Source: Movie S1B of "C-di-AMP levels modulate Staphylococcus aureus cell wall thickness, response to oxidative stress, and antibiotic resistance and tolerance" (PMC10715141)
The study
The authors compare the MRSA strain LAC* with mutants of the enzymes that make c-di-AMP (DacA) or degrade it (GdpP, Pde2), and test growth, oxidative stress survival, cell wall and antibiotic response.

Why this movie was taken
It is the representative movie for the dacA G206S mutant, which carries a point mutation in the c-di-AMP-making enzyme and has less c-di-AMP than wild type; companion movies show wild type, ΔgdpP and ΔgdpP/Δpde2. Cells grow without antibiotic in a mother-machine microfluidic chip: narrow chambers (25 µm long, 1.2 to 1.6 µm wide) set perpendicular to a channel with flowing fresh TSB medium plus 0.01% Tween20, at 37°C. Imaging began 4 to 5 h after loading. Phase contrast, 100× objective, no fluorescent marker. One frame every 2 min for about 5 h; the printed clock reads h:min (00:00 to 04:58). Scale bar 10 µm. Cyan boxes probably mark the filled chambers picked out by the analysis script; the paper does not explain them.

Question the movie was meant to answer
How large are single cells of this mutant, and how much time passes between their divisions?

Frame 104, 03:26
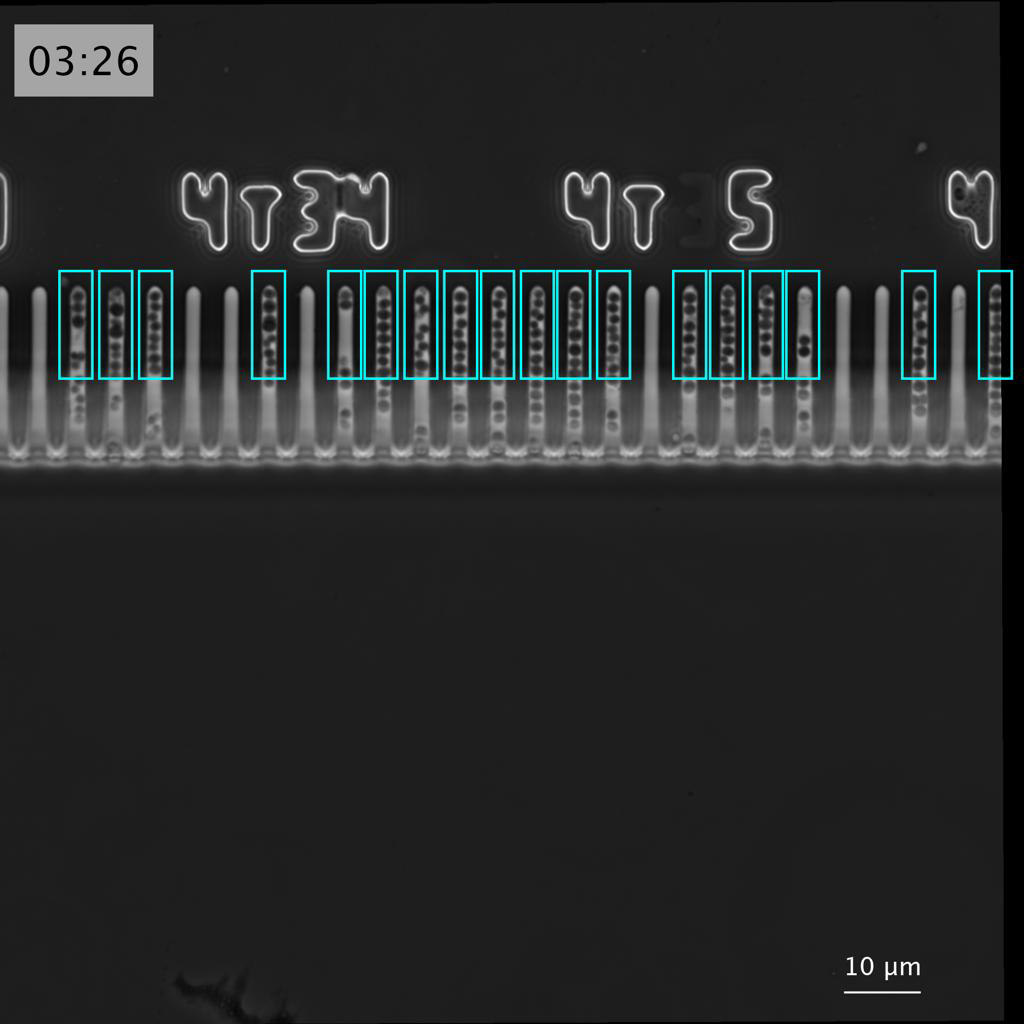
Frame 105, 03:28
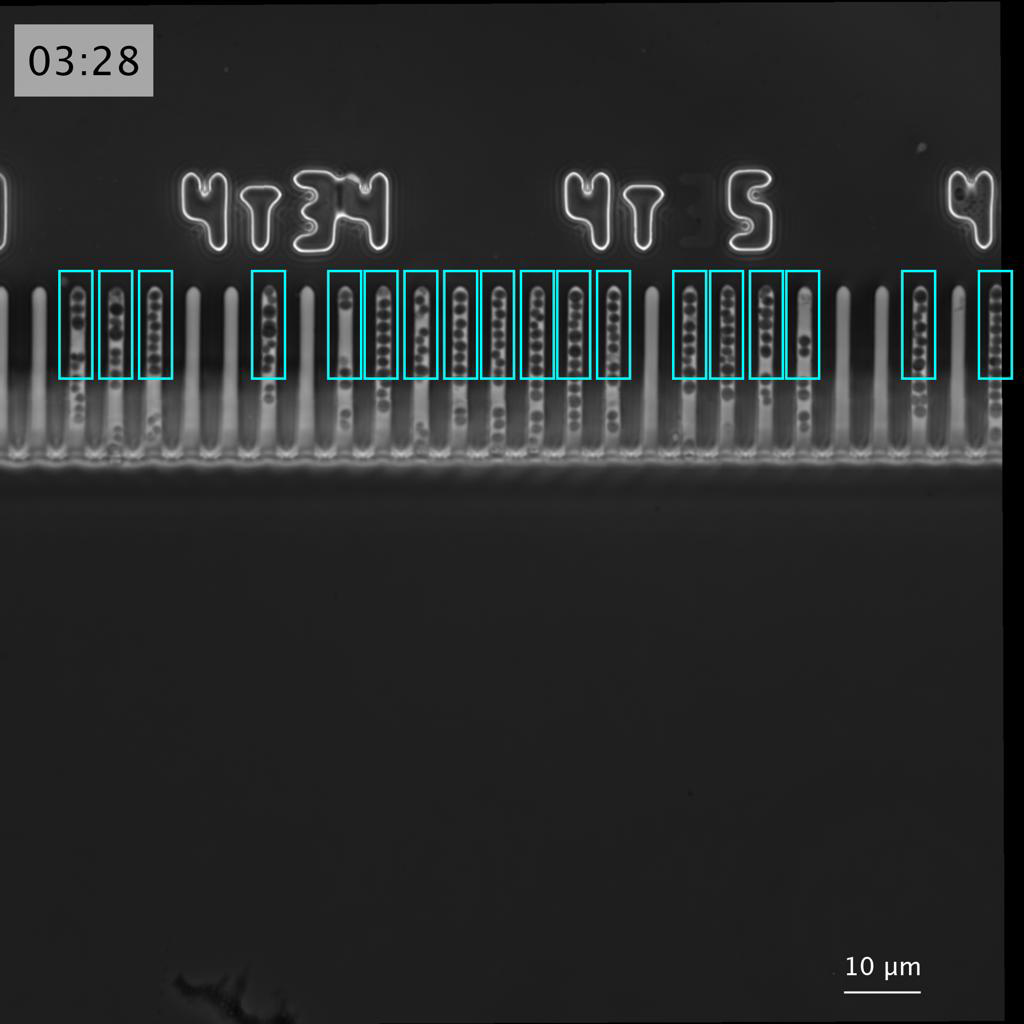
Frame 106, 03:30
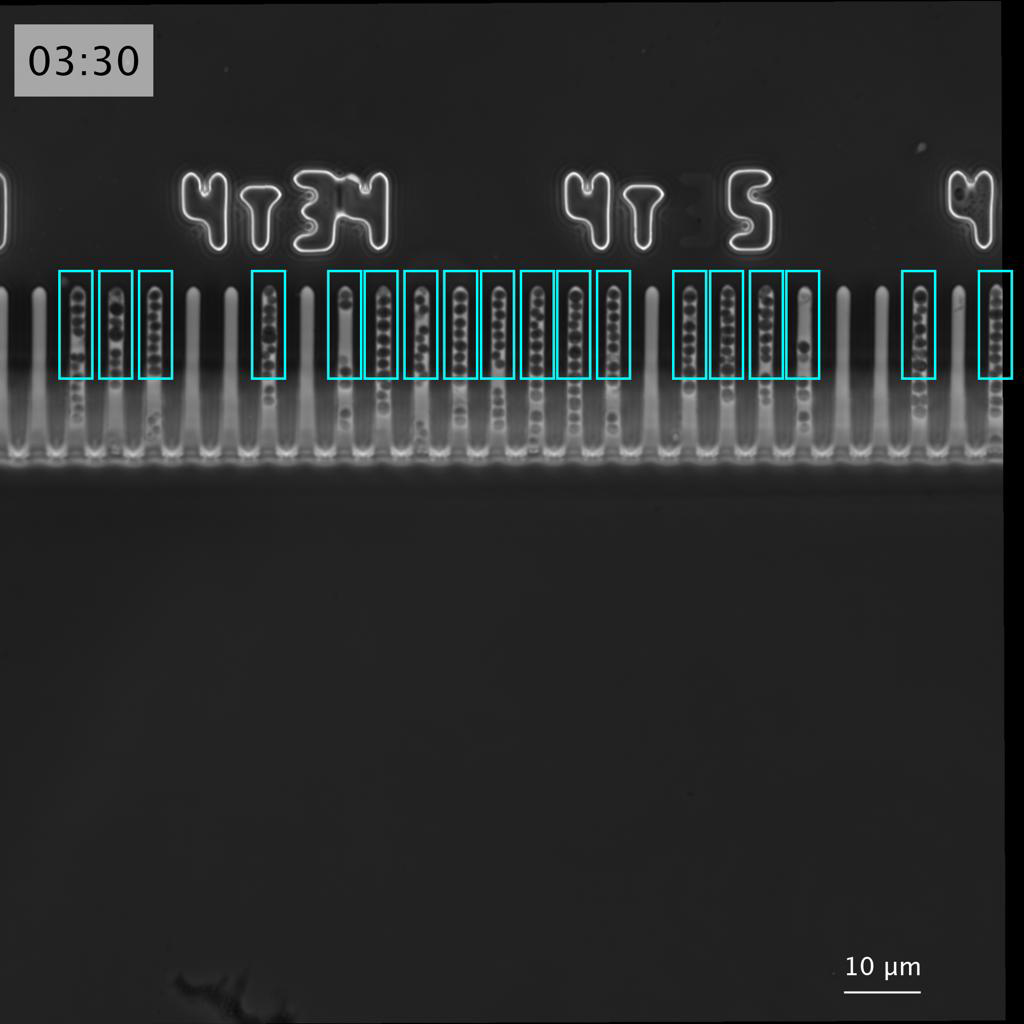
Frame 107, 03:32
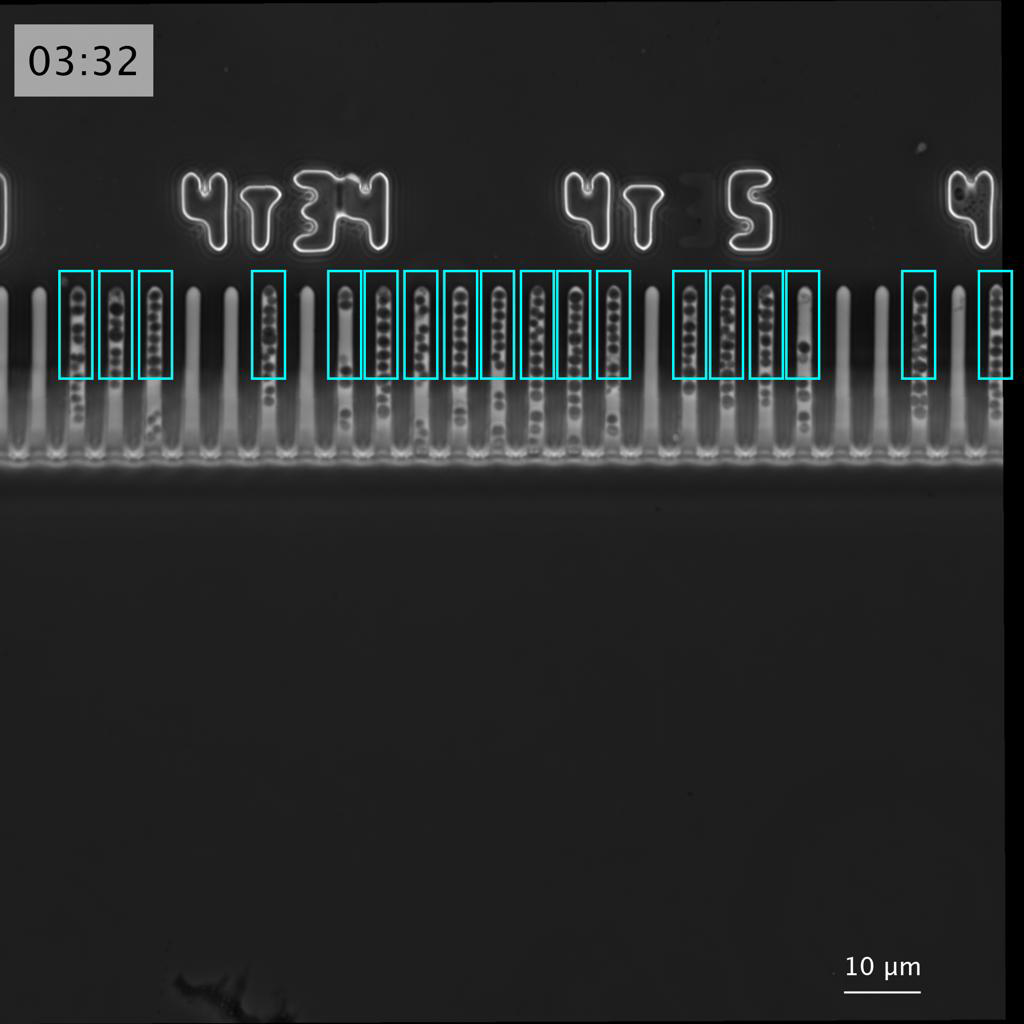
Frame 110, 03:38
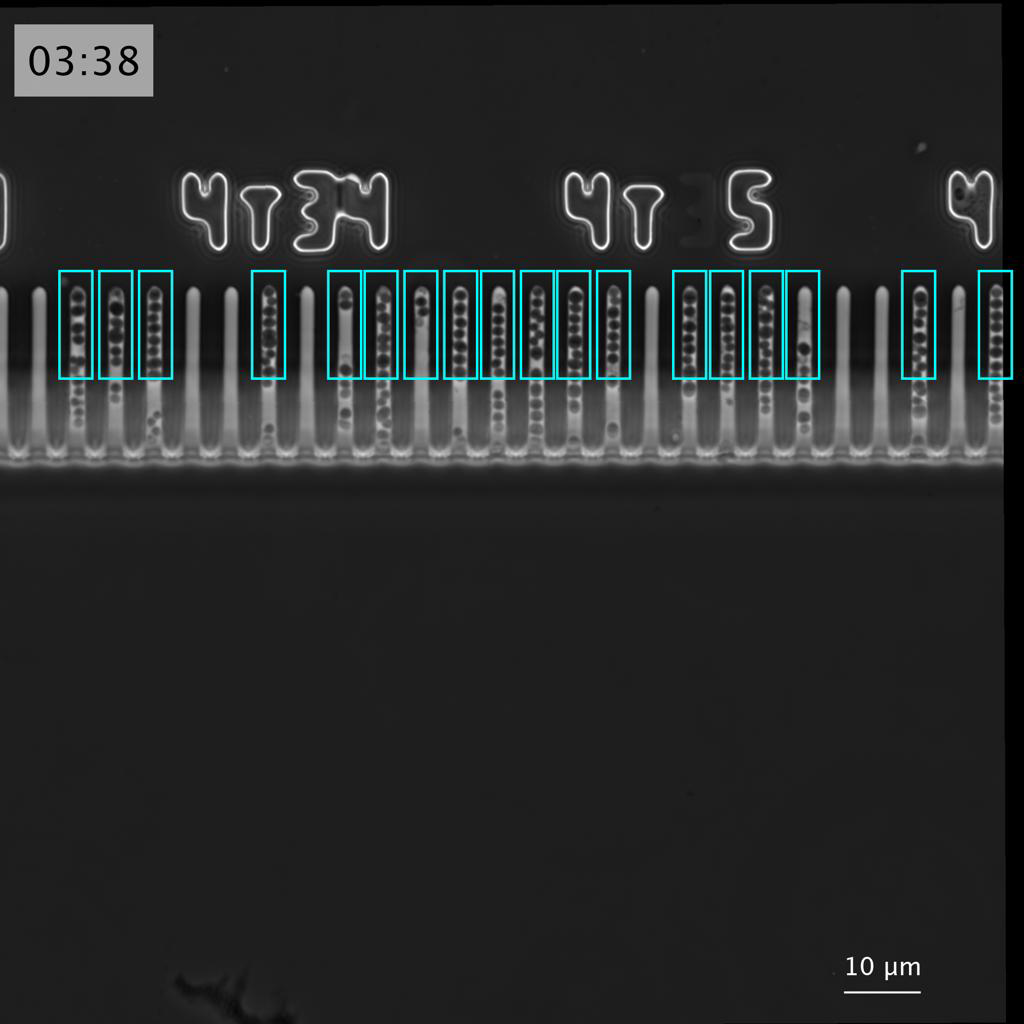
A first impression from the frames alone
The surviving partner of a lysed cell leads to an oversized coccus that fragments late into a clump. Frames show: a large touching pair is present by 03:14 to 03:26. One partner pales by 03:30 while the other stays dense, enlarges and splits into offset cells by about 04:02. By 04:26 an unusually large dark coccus is in the same group. It becomes uneven by 04:34, is a clump of several bodies at 04:40, and leaves two dense bodies beside pale material at 04:54. Inference: this lineage may build septa but separate late, so several cells stay joined inside one outline and then come apart together, sometimes with rupture. That would link large size, delayed separation and lysis to one septal defect. The opposite fates within a touching pair suggest that rupture depends on a local wall flaw, not on shared medium or average turgor.

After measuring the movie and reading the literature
Giant staph cell splits after its sister fades
In one chamber a staphylococcus lineage lost one of the two sister cells after 2 of 2 traced divisions, and the second survivor grew to about 2.2 micrometres before abruptly becoming a clump, but giant and fading cells also occur in wild type, so these movies do not tie the events to the mutation.

What could not be tested comes first: the movie has no septum or viability marker, and I traced sister fates in one lineage only. Cause and mechanism stay open.

The chamber holds a small detached group that can be followed almost cell by cell. A single body splits into a touching pair between 03:10 and 03:12. At 03:26-03:30 the lower, larger partner shrinks and is left as a pale shell. The survivor regrows from 1.41 to 1.76 µm and splits at 04:02. The first reader then missed a step: one of these daughters also fades, between 04:08 and 04:18. The 'unusually large coccus' is its sister, which enlarges from 1.90 to 2.20 µm by 04:32. So 2 of 2 traced pairs lost one member.

The late change is real. In one frame (04:32 to 04:34) the smooth body becomes lobed and its strongly dark area falls from 1.33 to 0.51 µm², while cells below keep their contrast. Absorbance did not fall, but my window was enlarged at that frame, so mass balance is not proved and partial lysis remains possible. Two, later about three, dense lobes are seen; the dead sister's shell should not be counted as a fragment. At 04:54 the column moves and two dense bodies remain.

Sliding of two cells is unlikely, because the giant is one continuous body. Hidden septa with late separation are possible but unseen, and both earlier divisions of this lineage separated within one frame. Opposite sister fates speak against a uniformly lethal medium, not for a wall flaw.

The controls do not support a mutant-specific claim. Large dark discs persist in 7 of 17 mutant and 7 of 22 wild-type lanes. Among viewed lanes, a giant turned lobed in 2 of 5 mutant lanes and was irregular in 1 of 4 wild-type lanes. Against my reading, blind scoring gave 9 clear palings in the mutant and 4 in wild type; the detector missed all three known cases in the target lane, so these numbers cannot be compared. A wild-type giant that never divided in 110 min is not the same behaviour.

The paper plots larger volumes and longer generation times, reports fewer PI-positive cells in this mutant, and filters out cells that never divide. Reduced autolysis is known for dacA G206S. The nearest time-lapse result is clpX, where lysis follows premature splitting.

I judge this a well-resolved anecdote from one lineage: a new case of known behaviour.

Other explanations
A. Late septal separation, several septa inside one outline (the reader's idea), about 20% as a mutant defect. FOR: one-frame change from smooth body to lobes; a third lobe within about 14 min; reduced autolysis in dacA G206S strains (PMC3754961). AGAINST: 2 of 2 earlier divisions of this lineage separated within one frame; an irregular giant occurs in WT; TEM of this strain shows a single septum in the one image printed. Septa are invisible here.
B. The giant is two cells brought together by sliding, about 5%. FOR: the fading sister overlaps its edge, so sizes near 04:16-04:18 may include it. AGAINST: that sister fades continuously while the other body enlarges (frames 125-134).
C. The change at 04:34 is partial lysis of the giant rather than division, about 15%. FOR: strongly dark area falls by more than half and stays low; pale area rises; the wider window prevents a clean mass balance; faint material at 04:54. AGAINST: several dense lobes persist and two dense bodies remain.
D. Death by a local wall flaw: untested. Opposite fates within a pair speak only against a medium effect sufficient to kill every cell; unequal size (the larger partner died first time), damage or squeezing in a 0.93 µm deep chamber fit equally. Turgor was not measured.

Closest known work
Nearest: PMC6760813 (opened in passages), clpX mutant time-lapse; 16% of cells lyse spontaneously at 30°C, ghosts torn at incomplete septa. Same: lysis tied to daughter splitting. Differs: premature splitting, other gene and temperature; wild-type lysed cells below 2%.
PMC12755775 (opened): ΔcxaR raises Sle1, with premature splitting and lysis; opposite timing.
PMC3754961 (opened): dacA G206S has reduced spontaneous and induced autolysis; bulk only, fits slow separation, not more lysis.
PMC5836111 (opened): dacA G206S cells larger; no time-lapse fate in the passages read.
PMC3215724 (opened): EzrA-deficient cells over 1.75 µm have delocalised FtsZ; a maximum dividing diameter is one hypothesis.
PMC3164647 (opened): loss of LTA gives large, clustered cells with misplaced septa; gdpP cells small.
PMC7679415 (opening only): Atl-domain mutants form clusters.
Left as new: one lineage of dacA G206S with two successive sister losses, followed by a late-dividing giant.

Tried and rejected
Blob-filter size distribution found too few cells and was discarded. A first absorbance script failed, replaced by a check, whose hand-set windows vary in height; the planned constant-window repeat was not run for lack of calls. The paling detector failed its positive control in the target lane and gave many false hits in crowded lanes; used only to show that paling occurs in WT. WT lane x=549 seemed to fragment at frame 78, but its giant moved below the box intact. The WT x=435 size rose to 2.82 µm at frame 125, then read smaller together with a sudden contrast change, so that peak may depend on focus. Defocus of the target was rejected with the cells below as control.

